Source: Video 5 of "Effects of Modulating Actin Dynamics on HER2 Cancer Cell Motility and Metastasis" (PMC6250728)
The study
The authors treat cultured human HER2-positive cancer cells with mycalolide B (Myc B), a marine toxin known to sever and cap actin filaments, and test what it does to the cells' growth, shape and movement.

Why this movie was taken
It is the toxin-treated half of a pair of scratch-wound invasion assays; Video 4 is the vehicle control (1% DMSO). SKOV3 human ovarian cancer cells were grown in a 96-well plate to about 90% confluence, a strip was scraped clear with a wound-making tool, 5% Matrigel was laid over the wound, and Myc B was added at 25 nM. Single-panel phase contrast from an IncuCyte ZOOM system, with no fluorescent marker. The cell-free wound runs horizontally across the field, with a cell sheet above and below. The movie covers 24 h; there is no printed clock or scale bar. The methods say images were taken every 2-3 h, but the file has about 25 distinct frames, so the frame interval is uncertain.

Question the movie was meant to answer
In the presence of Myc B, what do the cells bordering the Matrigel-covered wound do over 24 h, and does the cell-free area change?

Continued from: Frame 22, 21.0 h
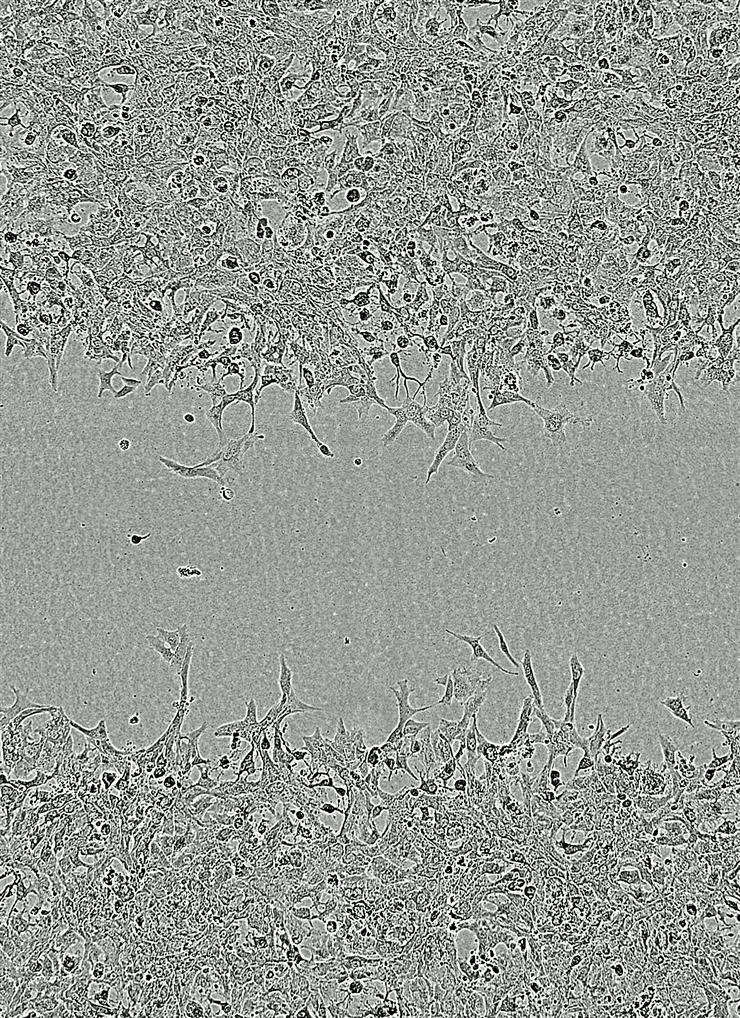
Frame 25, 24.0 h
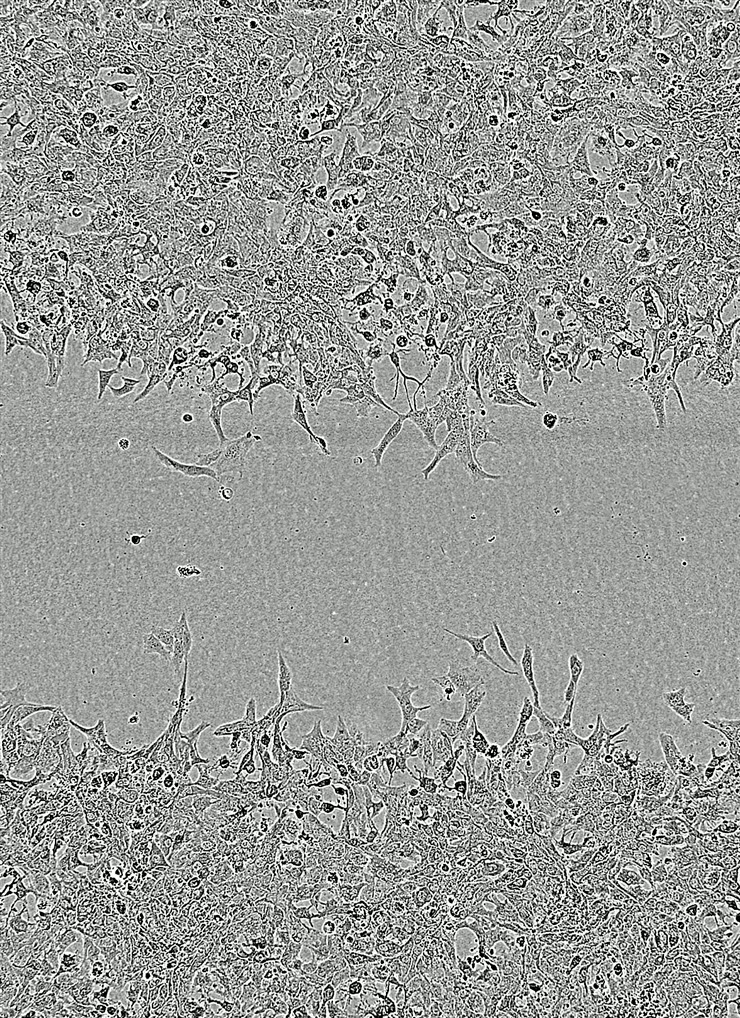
The SKOV3 cells end the movie still unable to close the wound, although some can bring a body forward. In the leftmost lower column, cell material gathers at the tip, which advances slightly while the stalk thins, so traction works at least locally. On the upper margin, the star-shaped cell beside the central fan sends out an arm that fills and narrows at its base into a spindle, while the fan's own leading finger holds or draws back slightly.

Other footholds fail. A flat cell beyond the fan, loosely tethered to its neighbour, rounds into a dense ball by 22 h and stays round at 24 h; delayed mitosis, adhesion loss or dying are all possible. The broad, flat cell loses one tether by 24 h, the broken fibre leaving a dense stub on it. The small dense body left behind when the sideways arm disappeared stays compact and does not move or respread, so it behaves like a fragment or an arrested cell. The stranded cell rounds without travelling.

Over 24 h, individual cells have entered the wound and its cell-free area has fallen by only about a quarter, mostly in the first 12 h. In the vehicle movie it falls by more than half, behind broad, dense fronts that almost meet in places. Together this supports impaired translocation with partly recovered spreading in Myc B, from one field of each.

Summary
SKOV3 sheets normally close a gap by polymerising actin at the front, gripping the matrix and pulling their bodies forward with actomyosin. Mycalolide B severs and caps filaments, so it should weaken each step. By 1 h, cells deep in both sheets had collapsed from flat polygons into compact bodies with thin, branched arms, and this deepened to a peak at 3-4 h; vehicle-treated cells stayed flat. Edge cells nevertheless kept extending antler-like arms, probably supported by microtubules or surviving actin, while most bodies stayed put. From about 5-6 h a few cells moved their bodies into the wound, and the deep sheets began to respread, which suggests a partly rebuilt actin network. Respreading continued to 24 h. One leading cell probably divided at 10-12 h. From 12 h some edge cells flattened into fans, columns and spindles, but others stalled, rounded or lost arms, and the wound narrowed little more. At 24 h both margins had ragged projections and most of the wound was still open.

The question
With 25 nM Myc B, bordering cells first collapse and arborise (0 to 4 h), then extend arms and send single cells or short columns forward (from about 5-6 h), and partly respread without advancing as a continuous sheet. The cell-free area shrinks by about 20% by 12 h and about a quarter by 24 h, leaving a continuous open strip. In the vehicle movie it shrinks by nearly half by 12 h and by roughly 55-70% by 24 h, depending on how strictly thin processes are counted. Some vehicle cells also enter as single spindles, so the clearest difference is the missing broad, dense front. The pair supports slowed invasion in Myc B, but it is one field of each, and the frame interval is uncertain.

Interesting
First, the collapse peaks at 3-4 h and then steadily reverses, yet rounded, arborised cells linger near the margins, more clearly at the upper one. In the same study, a LifeAct-labelled SKOV3 cell in 25 nM Myc B shrinks to about a fifth of its area and respreads within 6 h, with patchy actin instead of long stress fibres, so recovery may rest on a rebuilt but different network. Why it recovers is a guess: labelled Myc B is retained inside cells after the medium is cleared (PMC13110761), so newly made actin outnumbering a fixed toxin dose is one possibility. Re-dosing, blocking protein synthesis and varying cell density under LifeAct imaging would test this.

Second, arms grow and fork while cell bodies lag, and later, cells respread while the front slows. Protrusion, spreading and translocation therefore look separable. Spikes formed in mycalolide A contain tubulin without F-actin and need microtubules (PMC6525181), which may explain the early arms here, but not necessarily the later thick ones. Tubulin and actin imaging, low-dose nocodazole and traction-force microscopy, with and without Matrigel, would separate the possibilities.

Third, a leading cell rounds and yields two spindles by 12 h, whereas another becomes two-lobed at 15 h and returns as one spindle at 16 h. Low-dose mycalolide A makes most HeLa divisions fail at cytokinesis (PMC6525181), so this dose may let some SKOV3 divisions finish and others fail. The first division is probable, the failure only possible. H2B-labelled nuclei, with a membrane marker and shorter intervals, would reveal binucleate cells directly.

